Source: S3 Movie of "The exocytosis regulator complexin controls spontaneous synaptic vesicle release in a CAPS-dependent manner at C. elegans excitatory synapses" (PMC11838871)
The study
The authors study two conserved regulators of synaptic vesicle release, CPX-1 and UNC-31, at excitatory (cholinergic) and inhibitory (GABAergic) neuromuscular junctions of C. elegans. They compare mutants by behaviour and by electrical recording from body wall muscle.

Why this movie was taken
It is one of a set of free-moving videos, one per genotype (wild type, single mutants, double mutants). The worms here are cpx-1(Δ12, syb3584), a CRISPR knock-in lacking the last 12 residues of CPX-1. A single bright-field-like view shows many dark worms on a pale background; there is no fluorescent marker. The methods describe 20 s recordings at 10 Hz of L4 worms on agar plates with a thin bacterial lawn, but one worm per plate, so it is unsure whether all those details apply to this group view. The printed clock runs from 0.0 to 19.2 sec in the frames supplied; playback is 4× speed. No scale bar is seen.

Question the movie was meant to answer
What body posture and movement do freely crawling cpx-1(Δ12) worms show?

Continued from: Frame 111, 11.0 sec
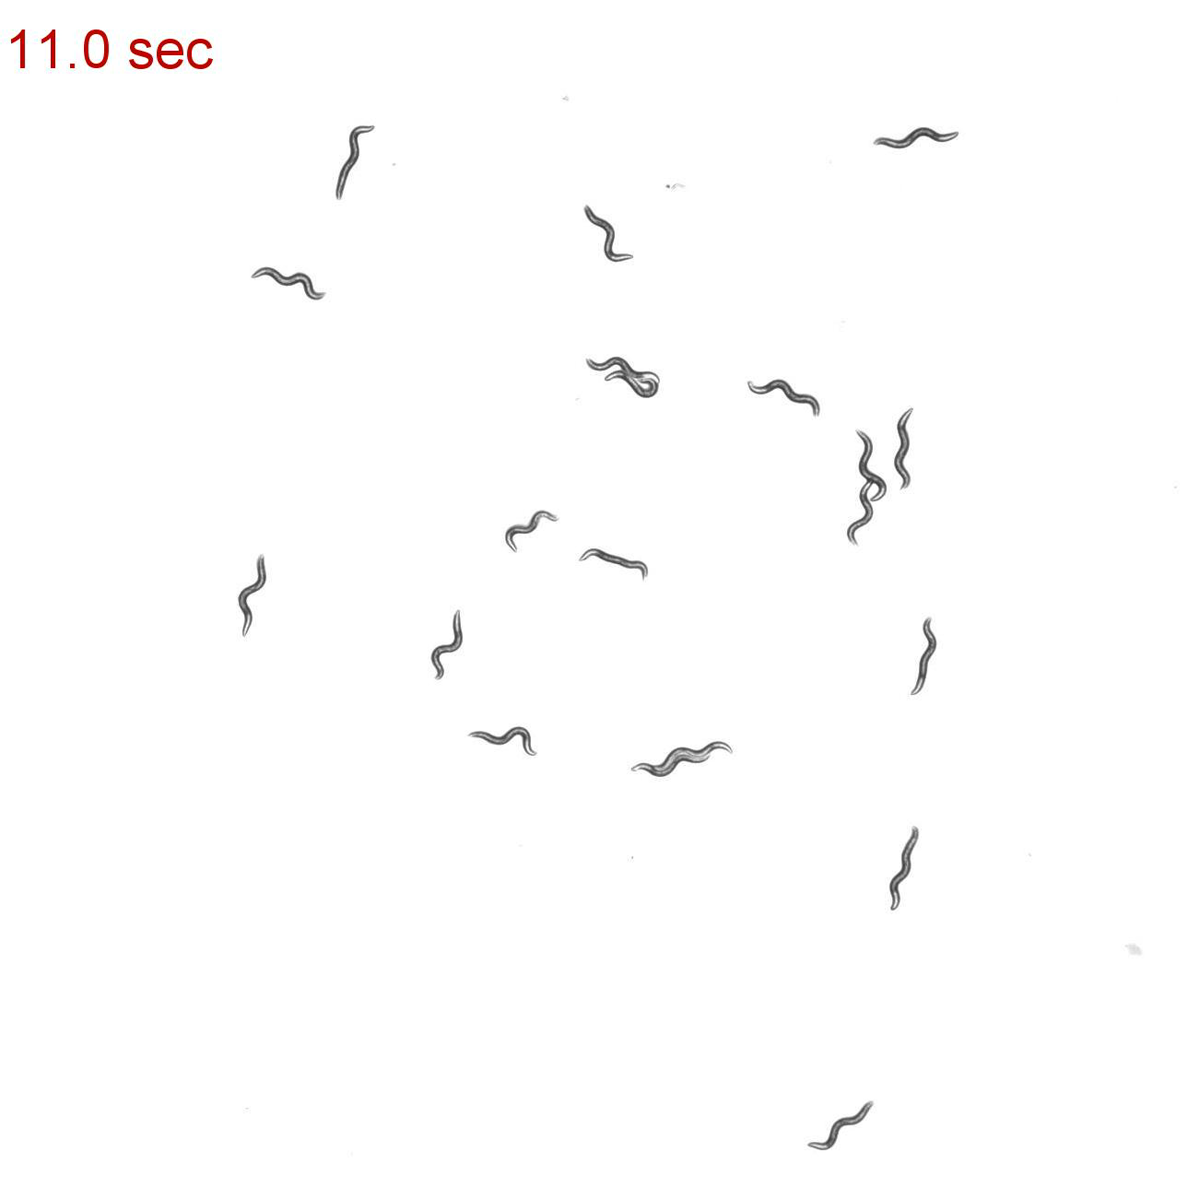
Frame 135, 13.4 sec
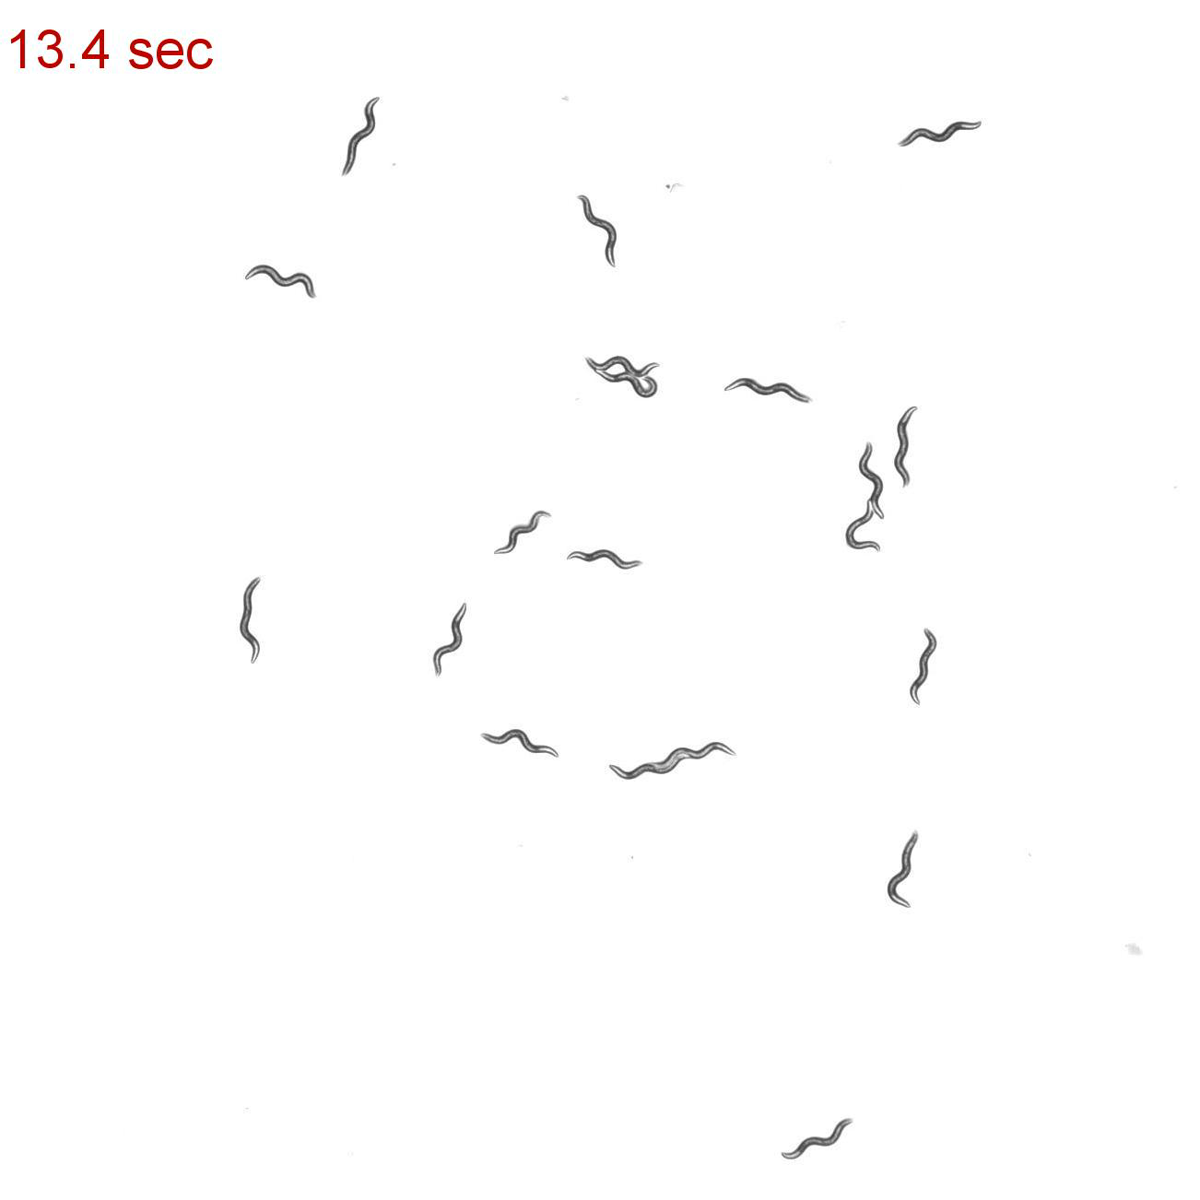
The trunk-straight worm recovers its wave: by about 11.8 s its midbody bends again, and by 13.4 s it carries alternating bends while moving only slightly. That favours a passing phase of the wave over lost trunk drive.

The coiled worm keeps drawing its body out through its own loop. Its head moves further along the neighbour, toward the neighbour's tail, while the loop stays in place and the tail tip comes into view at the top of it. The bend is therefore fixed in position on the plate while the body slides through it slowly. The end swinging up on the far side of the coil is the neighbour's head.

On the right, head-to-head contact is followed by a second reversal, this time in the lower worm. From about 12.0 s it draws its head back by roughly a quarter length and its tail bends into a deep hook by 13.4 s, while the upper worm straightens its head and moves forward past it. Contact may have evoked the reversal, but the two had touched for about 2 s before it began.

Propulsion stays uneven: several worms advance about a third of a length, one near the top backs slightly and others hardly move. Near the bottom, the paired worms slide further past each other, so their contact does not block crawling.

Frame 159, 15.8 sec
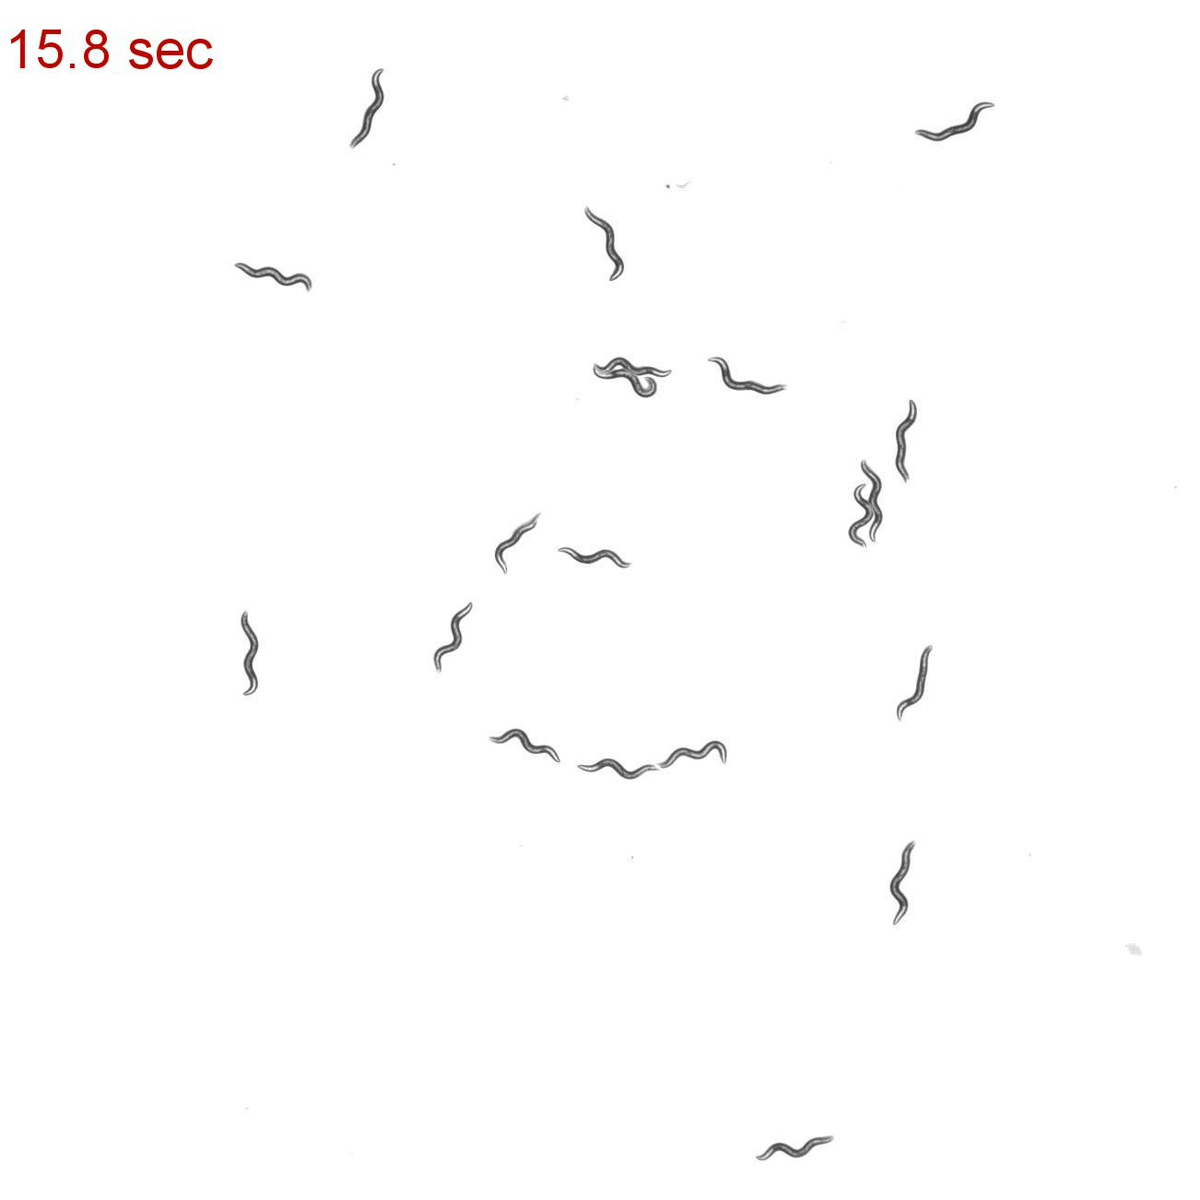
The circuit again turns a head bend into a new direction of travel. The worm beside the coiled pair swings its head sharply to one side from about 14.2 s. By 15.8 s its tail has been drawn forward by about a third of a length, so the wave follows the steering bend.

The coiled worm's tail loop opens into a J-shaped hook without moving far, while its head comes to overlap the neighbour's tail. The neighbour's own head extends beyond the coil on the opposite side. This supports the coiled worm's body being drawn out through its own bend, though very slowly.

On the right, the lower worm ends its reversal: from about 14.6 s its head pushes forward on the far side of the neighbour and its hooked tail is drawn in, while the neighbour pushes about a quarter length alongside it. Backing, tail hook and forward restart thus take about 3 s here.

The paired worms near the bottom slide apart until only their tails meet, confirming that contact did not hold them. Two other worms briefly straighten their trunks, one then bending again at an end. Several worms advance about a third of a length while others barely move, so crawling remains coordinated but uneven.

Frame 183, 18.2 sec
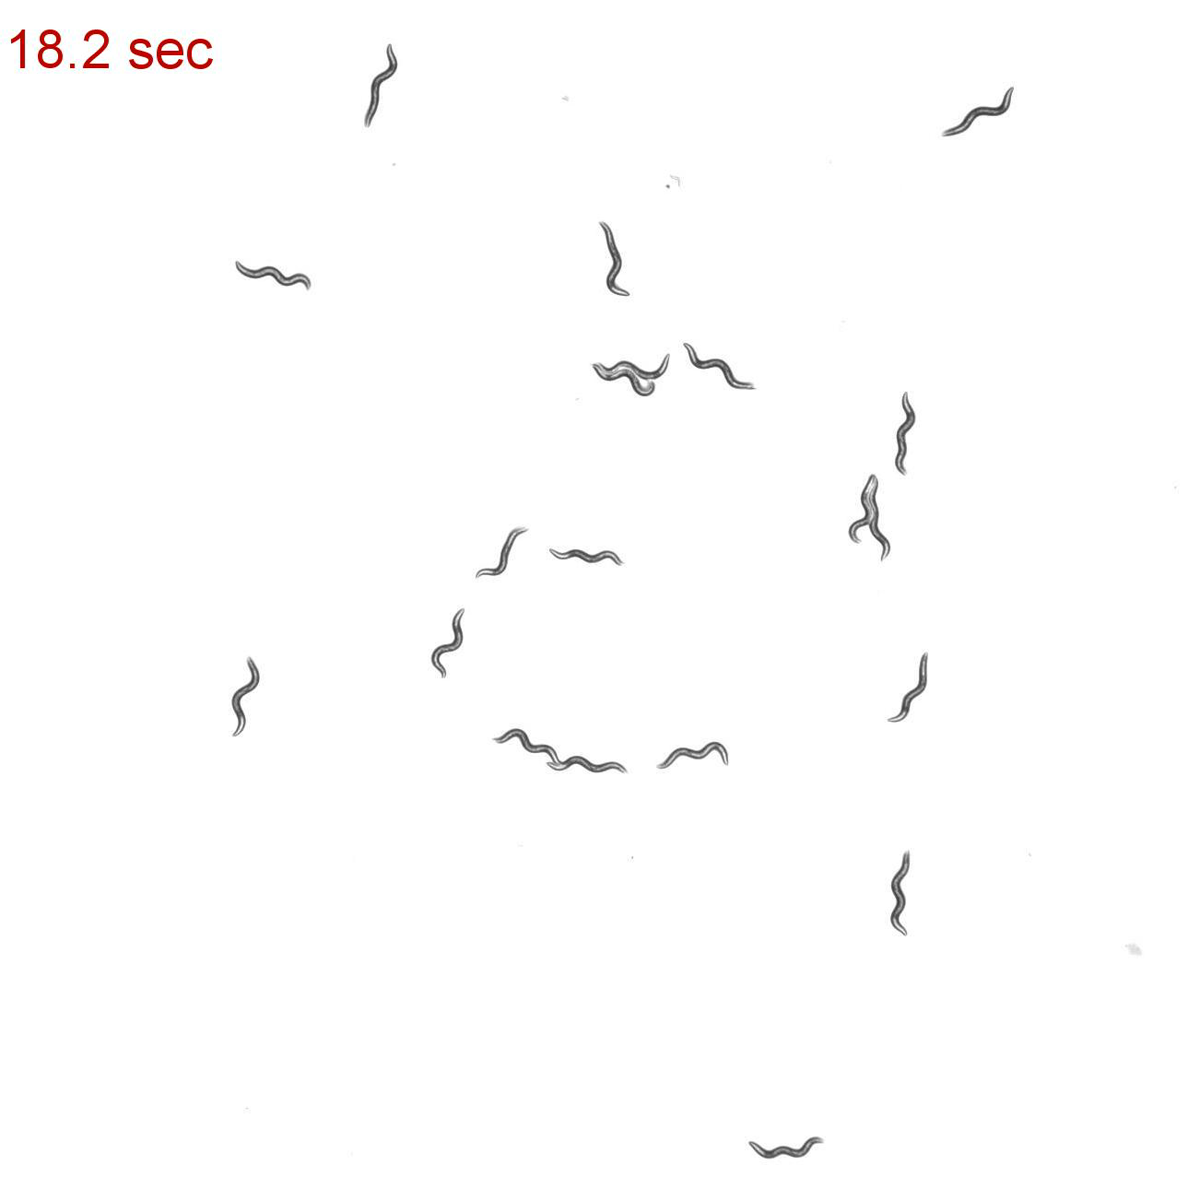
Head bends again pass into propulsion, so motor neuron output still alternates well enough to steer and drive the body late in the recording. The left-hand worm swings its head across by about 16.6 s and then advances roughly half a length. The worm beside the coiled pair travels about a third of a length along its new heading, towards the pair.

The coiled worm pauses: its J-shaped tail hook keeps nearly the same place and its head stays beside the neighbour's tail. The end that bends aside beyond the coil is the neighbour's head, so that movement says nothing about the hook. A locally held tail bend remains possible, as does a simple halt in its slow crawl.

On the right, the lower worm's head slides along the neighbour's tail until the two lie side by side along one half, with their other ends splayed, probably aligned by surface-film capillarity. Near the bottom, one worm crawls head-on into a nearly stationary neighbour by about 17.4 s, and neither clearly retreats. Of the trunk-straight worms, the right-hand one regains midbody curvature, again favouring a passing wave phase.

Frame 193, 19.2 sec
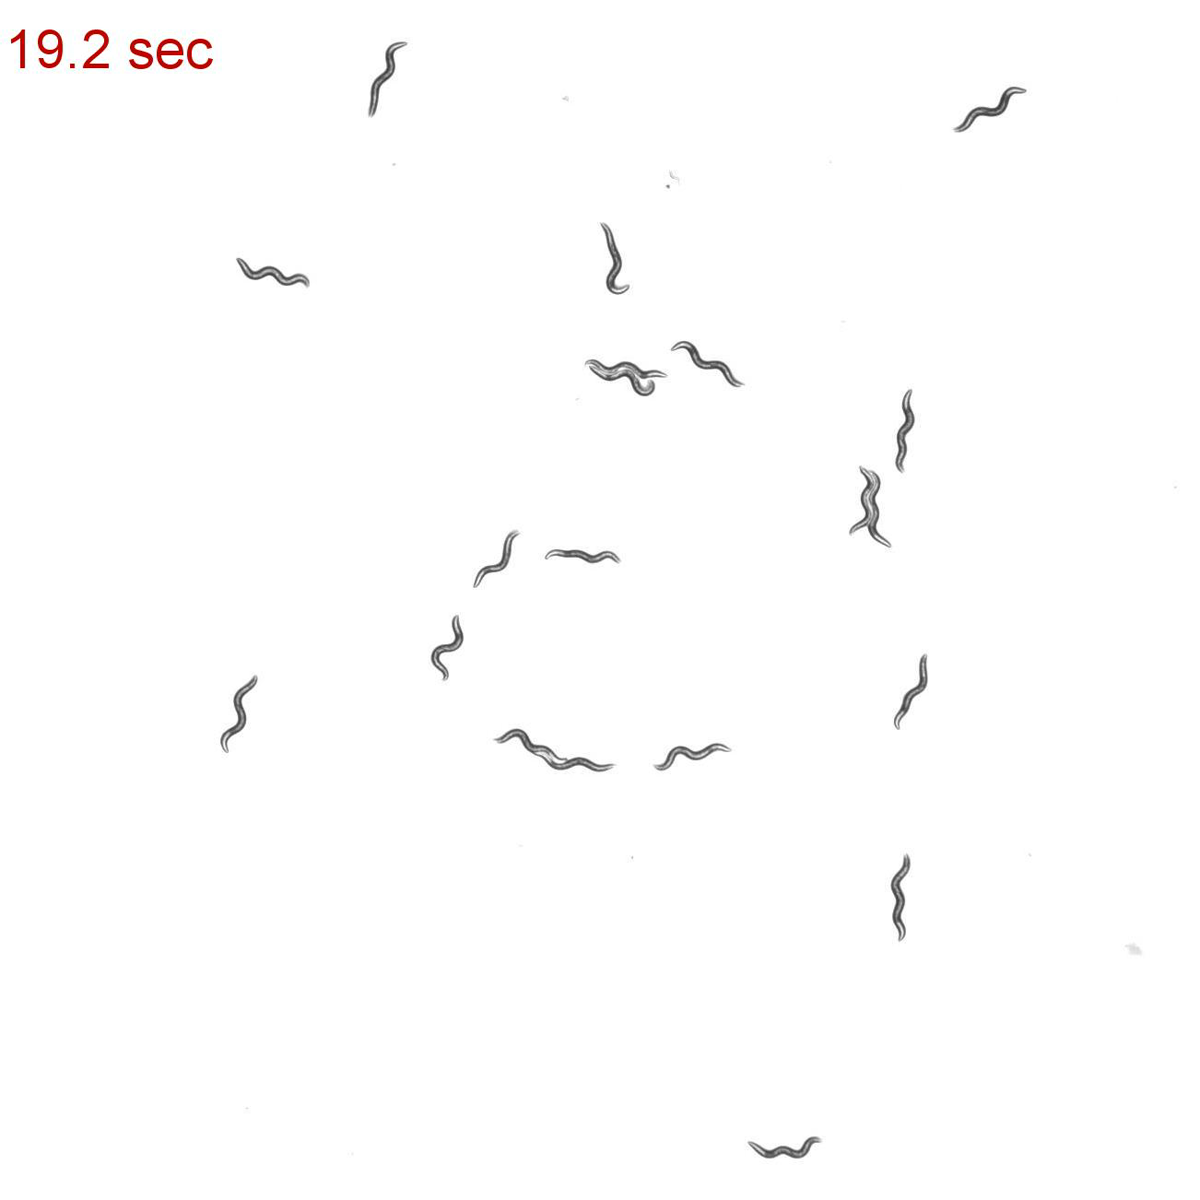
The motor circuit is still producing brisk, alternating end bends and travelling waves as the recording closes, so transmission has not visibly faded over 19 s. The left-hand worm continues about a quarter of a length along its new path while its bends shift. Several others swing the head across within the second; near the bottom, one worm opens a hooked head into a shallow bend with little progress.

The coiled worm's J-shaped tail hook still stays put, while the neighbour's head swings back into line beyond it. The hook is thus a slow or held posterior bend in one worm, beside a neighbour whose head moves freely. The colliding worms near the bottom now overlap further, and those on the right stay side by side, without a clear retreat in this second.

Overall, losing CPX-1's last 12 residues leaves coordinated crawling, steering and complete switches from backing to forward movement. Uneven progress and the deep tail bends that accompany some reversals are candidate defects, but judging them needs the wild-type movie.

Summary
The worms crawl by passing dorsal and ventral bends along the body. Cholinergic motor neurons contract muscle on one side while GABAergic neurons relax the other, and CPX-1 regulates vesicle fusion at these junctions. Without its last 12 residues, nearly all of the 20 worms keep smooth alternating bends from 0.0 to 19.2 s, with no general paralysis or hypercontraction.

Progress is uneven. The fastest, at the upper left and left, travel about two and a half body lengths, while a few flex almost in place. Several worms switch between forward and backward crawling: at least four are backing up by 2.3 s. One in the middle of the group backs into a deep tail loop by 4.1 s, then leads out head-first and is open by 8.6 s, its path only some 40 degrees from its first head direction; this is a reversal, not an omega turn. Two other worms bend the tail deeply while backing. Another has its tail coiled from the start; from about 9.0 s its head crawls along a neighbour and the coil slowly opens to a hook. A briefly straight trunk at 11.0 s bends again by 13.4 s. Touching worms mostly slide, cross or align; two on the right each back up briefly around their head-to-head contact.

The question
Freely crawling cpx-1(Δ12) worms show mostly normal-looking sinusoidal posture, with travelling waves, head-led steering, and several reversals, some with a deep tail bend. Forward progress is intermittent and varies greatly between worms, and one worm keeps a bent tail throughout.

The movie answers the descriptive question clearly: 0.0 s shows posture, 4.1 and 8.6 s show the tail loop and its release, and comparing 0.0 with 19.2 s shows displacement. Beside the companion movies, the defect looks mild. Trackable worms average about 0.11 body lengths per second (16 worms) against 0.13 in wild type (9 worms), a difference too small to resolve here, and mean body curvature is the same. Complete cpx-1 mutants average about 0.05 (17 worms), with many worms in hooks or hairpins. This is one movie per genotype and leaves out most overlapping or coiled worms. Posture also cannot show whether spontaneous or evoked release has changed at either junction.

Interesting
1. Progress differs widely among worms of one genotype. This could be ordinary roaming and dwelling on food, or unstable motor drive. The wild-type movie also contains fast and slow worms, which favours the first, but the cause is unknown. Longer tracking of single worms beside wild type, with and without food, would show whether each worm switches state.

2. Some reversals come with a deep tail bend. Two of the 16 trackable worms bend the tail by about 140 degrees, while none of the nine trackable wild-type worms exceeds about 90; complete cpx-1 mutants often exceed 100. One further worm keeps a tail coil, then a hook, for 19 s, drawing its body through it slowly. This could reflect unbalanced excitation and inhibition in the posterior body, but the numbers are small and contact or sticking could contribute, so confidence is low. Scoring tail bends per reversal in isolated worms, with muscle calcium imaging, would test it; restoring full-length CPX-1 in cholinergic or GABAergic neurons would locate any defect.

3. Worms meet and stay together: three pairs are in contact at both 11.0 and 19.2 s, though one pair has changed. Wild-type worms in the companion movie also cluster for many seconds, so surface-film capillarity or ordinary tolerance of contact is enough to explain this. Two small retreats on the right argue against a loss of touch response. Calibrated touch tests would be needed to detect a partial change.

